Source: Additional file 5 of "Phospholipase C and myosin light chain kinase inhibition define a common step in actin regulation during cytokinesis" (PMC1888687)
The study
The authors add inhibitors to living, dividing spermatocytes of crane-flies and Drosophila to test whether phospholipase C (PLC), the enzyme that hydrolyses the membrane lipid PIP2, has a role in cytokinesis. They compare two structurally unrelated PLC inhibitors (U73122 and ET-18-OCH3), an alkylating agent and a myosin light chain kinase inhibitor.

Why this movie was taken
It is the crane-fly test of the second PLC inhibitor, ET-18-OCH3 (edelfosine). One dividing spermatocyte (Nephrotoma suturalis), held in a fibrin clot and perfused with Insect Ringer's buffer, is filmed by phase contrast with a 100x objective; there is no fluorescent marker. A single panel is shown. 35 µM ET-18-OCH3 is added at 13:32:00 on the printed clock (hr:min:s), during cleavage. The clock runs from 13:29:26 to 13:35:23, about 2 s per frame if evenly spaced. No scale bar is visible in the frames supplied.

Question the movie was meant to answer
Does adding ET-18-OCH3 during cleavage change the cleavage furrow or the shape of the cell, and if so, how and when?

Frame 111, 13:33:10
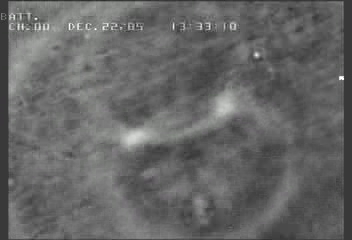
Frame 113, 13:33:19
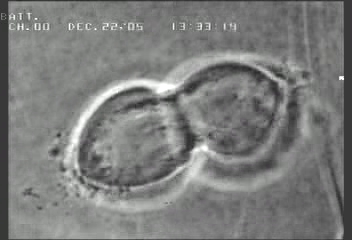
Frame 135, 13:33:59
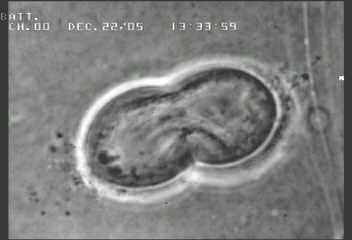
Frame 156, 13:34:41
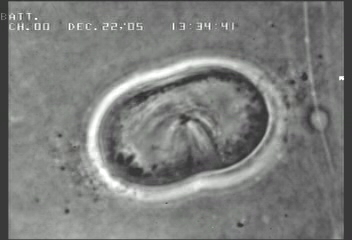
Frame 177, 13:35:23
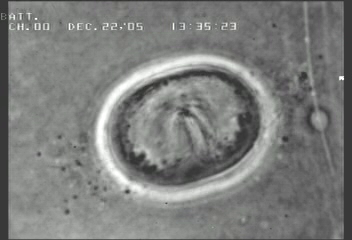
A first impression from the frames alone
A dark knot leaves the furrow tip and travels inward while the furrow membrane retreats outward. Seen: as the wedge-side notch opens (frames 121-131), a compact dark knot separates from the membrane. It moves toward the cell centre and stays there (frames 141-177), with light and dark strands fanning back toward the old furrow cortex. The knot and membrane move in opposite directions, so the furrow is not simply relaxing as one unit. Inference: something mechanically coupled to the furrow tip lost its link to the membrane, or was pulled or pushed inward by another structure. PIP2- and septin/anillin-type links between ring and membrane are one known class of coupling. The knot could equally be mitochondria or gathered midzone microtubules. The notes describe this motion but do not explain it.

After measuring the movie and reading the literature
Inner strands stay bent while furrow membrane retreats
In one drug-treated insect sperm-forming cell that lost its cleavage furrow, the membrane on one side moved outward while a dark knot and the strands beside it moved the other way, across the middle of the cell.

A crane-fly spermatocyte in cleavage is given ET-18-OCH3 and its furrow opens. The first reader saw a dark knot part from the furrow tip and move inward while the membrane moved outward. In this one cell that is real. Just inside the wedge-side notch lies a dark body in the equatorial band; it separates from the membrane at about frames 121-125 and can be followed to the end as the apex of a tent of strands. A kymograph shows the two diverging smoothly from about frame 122. The gap grows from 16 to 69 pixels, and the knot passes from 19 pixels on the wedge side of the cell's centre to 13 beyond it. A fixed bead and dust speck shift by under 2 pixels meanwhile. Focus was drifting during part of this, so depth is unknown.

The reading needs changing. The knot does not travel alone. Along the same axis it moves 28 pixels, the strands beside it 23 and 19, and the far furrow cortex 19; only the wedge cortex goes the other way, by 23. It moves until about frame 170 rather than stopping at 141. The cell shortens from 212 to 158 pixels over these frames. My best explanation, at about 60%, is that a strand bundle already pinched by the furrow stays bent and bows further as the cell rounds. What the knot is made of and what moves it are untested.

Evidence against should be plain. A knot is seen in 1 of 4 regressing cells, and 1 of 2 crane-fly ones. The U73122 crane-fly cell regresses slightly with neither knot nor bowing. The Drosophila cell given ET-18-OCH3 keeps bowed strands with a clear gap, by eye only; its kymograph is spoiled by focus jumps. ML-7 is unclear. The paper's fixed ET-18-OCH3 crane-fly cell has an unkinked spindle, and the equatorial band's shortening to the knot fits a contracting ring segment as well as a bend. Lost equatorial F-actin and phospho-myosin weigh against such a ring.

The source paper already says that in U73122-treated Drosophila cells the mitochondria and membranes along the spindle stay constricted, and often constrict further, as the furrow regresses. It prints this crane-fly cell with the knot visible, uncommented. One-sided release of the ring from the membrane is reported in COPII-depleted spermatocytes. What is left is a single, vivid crane-fly case of a known kind. Live labelling of myosin, anillin, tubulin and mitochondria, with a z-stack, would decide.

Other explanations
1. Detached contractile-ring segment that keeps contracting (about 15%). For: the knot begins in the equatorial band beside the furrow tip; the band shortens to the knot; strands fan back to the old cortex; ring-membrane release is reported in COPII-depleted spermatocytes. Against: in fixed ET-18-OCH3 cells equatorial F-actin is sparse (crane-fly) and phospho-myosin is lost from the equator (Drosophila); neighbouring strands and far cortex make most of the same movement. Small bright F-actin dots in treated cells, Fig. 6B, C, are unexplained.

2. Fold or pit of the upper or lower cell surface seen in projection, the knot still on membrane (about 12%). For: single plane, focus drifting during the event, tent-like ridges. Against: contrast holds through the drift and the knot passes the centroid of a nearly round cell. Not excluded without a z-stack.

3. Mitochondrial or granule clump carried by cytoplasmic flow (about 5%). For: a dark body. Against: it stays the vertex of the strands, and patches in both daughter halves move far less along the axis.

4. Something else or a mixture (about 8%).

5. Stage drift or a splice: excluded for displacements of this size.

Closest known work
Nearest: PMC1888687 (source paper, opened): inner structures stay constricted, and often constrict further, while the membrane regresses, in Drosophila with U73122. Left as new: the same kind of event in one crane-fly cell with ET-18-OCH3, one-sided, with a compact knot that passes the cell centre.

PMC11050551 (opened, passages): in COPII-depleted Drosophila spermatocytes, myosin, anillin and septin rings dissociate from the membrane, from one side of the furrow, and the furrow regresses. Same: one-sided ring-membrane release with regression in male meiosis. Differs: genetic, labelled; no inner knot in the passages read.

PMC3758542 (opened, passages): Syndapin links PI(4,5)P2 and Anillin; mutant spermatocyte furrows are often asymmetric, then regress. Differs: no inner knot in the passages read.

Not read: Wong et al. 2005 Curr Biol, and reference 9 of the source paper (earlier crane-fly inhibitor work). Either might describe this.

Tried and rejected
Drift and splice: rejected by fixed bead and dust tracks and frame differences, except for 2-3 px at frames 116-122. Knot moving independently of the rest of the equator: rejected, strands and far cortex make most of the same shift. Bowing caused by cell shortening: shortening overlaps in time but cause is not shown. Far-edge distance and area: dropped because of segmentation jumps. Repeat of strand movement in S6 by kymograph: not shown because of focus jumps. Specificity to PLC inhibition: not testable; the only other crane-fly regression opened (S3) is slight, and no crane-fly ML-7 movie is supplied.

